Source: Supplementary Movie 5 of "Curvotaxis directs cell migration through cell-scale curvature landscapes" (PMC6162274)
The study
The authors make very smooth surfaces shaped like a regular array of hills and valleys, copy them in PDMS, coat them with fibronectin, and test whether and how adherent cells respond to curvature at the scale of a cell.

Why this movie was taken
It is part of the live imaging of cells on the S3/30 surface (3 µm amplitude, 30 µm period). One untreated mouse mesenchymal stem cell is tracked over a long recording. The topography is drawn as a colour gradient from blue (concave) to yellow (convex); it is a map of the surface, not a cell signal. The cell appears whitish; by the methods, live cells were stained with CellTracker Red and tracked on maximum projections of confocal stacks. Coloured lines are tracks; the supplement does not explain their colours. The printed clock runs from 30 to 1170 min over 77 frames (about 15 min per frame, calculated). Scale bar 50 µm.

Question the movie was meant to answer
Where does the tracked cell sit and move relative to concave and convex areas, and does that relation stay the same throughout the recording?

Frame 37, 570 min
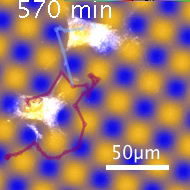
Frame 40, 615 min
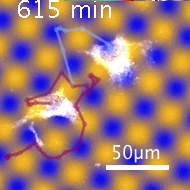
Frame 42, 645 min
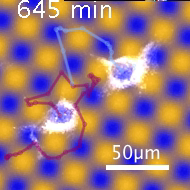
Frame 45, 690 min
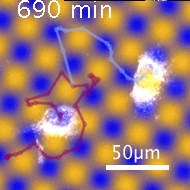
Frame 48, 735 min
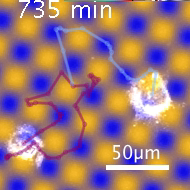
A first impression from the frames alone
The piece without a visible nucleus leaves the valley and stays on a saddle: a built-in test of nuclear curvature sensing. Frames: at 540-570 min the piece lies on the edge of a concave area. By about 675-735 min it sits on the saddle/slope between two valleys and two hills and stays there for hours, while whole cells nearby repeatedly place their nuclei in valleys. Inference: if the nucleus gives cells their concave bias, a fragment without one should lack it, and this piece fits that. But it is much smaller than one period, so it may simply not sense this curvature, or it may be stuck to old adhesions. One fragment is only suggestive, but it makes a natural experiment inside the same field.

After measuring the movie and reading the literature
A shed cell scrap ends on a saddle
In one recording, one small piece of cell with no visible nucleus moved from the edge of a valley to the saddle and slope beside it and stayed there for over eight hours, but without matched pieces to compare it cannot show whether the nucleus is what draws cells into valleys.

What cannot be answered comes first. To say that a piece of cell misses valleys because it lacks a nucleus, one needs matched pieces with and without nuclei, a flat control and a DNA stain. None exists in these files, so the proposed 'built-in test' is not a test. The count is one piece in one movie.

The observation itself holds. On the fitted surface, the piece lies 3.7-6.3 µm from a valley bottom in 8 of 8 frames at 540-645 min. From 660 to 1170 min a saddle is the nearest landmark in 34 of 35 frames. It wanders there: valley-side slope, then hillside (mean height +0.22 at 840-975 min), then close to the saddle. My first report called the hillside phase 'not a saddle'; the distances favour the reader's words 'saddle/slope'. The exact exit time is uncertain, because the piece was then a strand spanning valley and saddle.

Movie 3, the parent field, corrects its history: the parent sheds tail strands by about 285-300 min, and a straight thread later points to or reaches the parent at 480-525 min. Two static spots there moved only 0.1 µm, so drift is unlikely.

The likeliest explanation is a tail remnant compacting on old adhesions, by recoil. This is inferred. One measurement goes against a simple version: between 780 and 930 min, while it moved uphill, the nearest large cell body was more than 10 µm away in 11 of 11 frames. Neighbours therefore do not explain that step, and an active cytoplast is a real rival.

Other small objects in Movie 3 point both ways. Thirty-three of 36 tracks average at intermediate heights, and five of seven pieces picked by eye lie on the convex side; yet 24 of 36 average below zero, and heights fall over time (20 down, 4 up). Tracks are not independent, so neither result decides. The whole-cell height average and the paper's flat actin plot are not matched controls: the first averages over hills and valleys, and the second is from the 100 µm surface.

The paper shows no such piece in the figures I opened (3, 5, 7), but it proposes testing enucleated cells. The nearest other paper opened, PMC7500557, studies cytoplast mechanics; the passages read have no curved surface. What remains new is one well-followed scrap and a hint that such pieces could be collected; the role of the nucleus is untested.

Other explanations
1. Active cytoplast moving without curvature preference, about 22%. For: shape change, and movement uphill with no body within 10 µm at 780-930 min. Against: net 11 µm in 645 min, apparent step 2.1 µm per 15 min includes mask noise. Untested.
2. Loss of a valley bias because the nucleus is absent, about 10%. For: 34 of 35 later frames nearest a saddle; no dark nuclear zone; the paper's LINC and Sun1 disruption weakens nuclear bias (height axis of the ±5 µm surface). Seven Movie 3 pieces chosen by eye had mean h +0.26, 5 of 7 above +0.2 and 0 of 7 below -0.5; chosen after viewing, some likely the same object twice. Against: one piece; no matched control; it was inside the valley in 8 of 8 frames at 540-645 min; across the 36 tracks h fell from +0.06 to -0.09 (20 down, 4 up, p = 0.0009), opposite to no bias. That p treats linked tracks as independent and may reflect recoil or regression to the mean.
3. Immobile debris, about 5%. Against: changes shape and moves while two static spots move 0.1 µm. Its early step is partly a mask effect.
4. Map or drift error, about 5%. The surface was imaged at the end; static spots argue against drift, but a constant offset was not tested.

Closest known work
PMC6162274 (opened; nearest): same surface, cells and movie; reports nuclear valley positioning and proposes, but does not show, enucleated cells on curvature. Left as new: one naturally shed piece whose position can be followed; no conclusion about sensing.
PMC7500557 (opened, passages only): cytoplasts keep their passive mechanics, and it cites work that 1D/2D migration does not need the nucleus. Cytoplasts are made deliberately; the passages read have no curved surface.
Not opened, listings only: PMC12341899 and PMC6841717 (movement of enucleated cells/amoebae), PMC4552846 (blebbing anucleate fragments), PMC11473597 (migrasomes on retraction fibres). That migrating cells shed tail pieces is established knowledge; I did not open a paper showing it. Six searches ran; a seventh, on nucleus-free curvotaxis theory, was refused for lack of calls.

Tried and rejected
First automatic segmentation lost the piece; hand-seeded masks replaced it. Automatic nuclei in Movie 5 (mean h -0.53) were often misplaced and are not used, so nuclei in valleys in this movie is by eye and from the paper. Movie 4 colour-based nuclei: 42% of 149 detections below -0.5 against 19% of surface, 1% above +0.5; these are repeated detections of few cells, with a weaker lattice fit (r = 0.79). Dropped from my first report: that cell contact accounts for the later movement; that the scrap behaves 'no differently' from others; whole-cell mean height as a matched control. Movie 3 distances assume a 30 µm period; its drawn scale bar does not agree with that, so areas there are approximate.

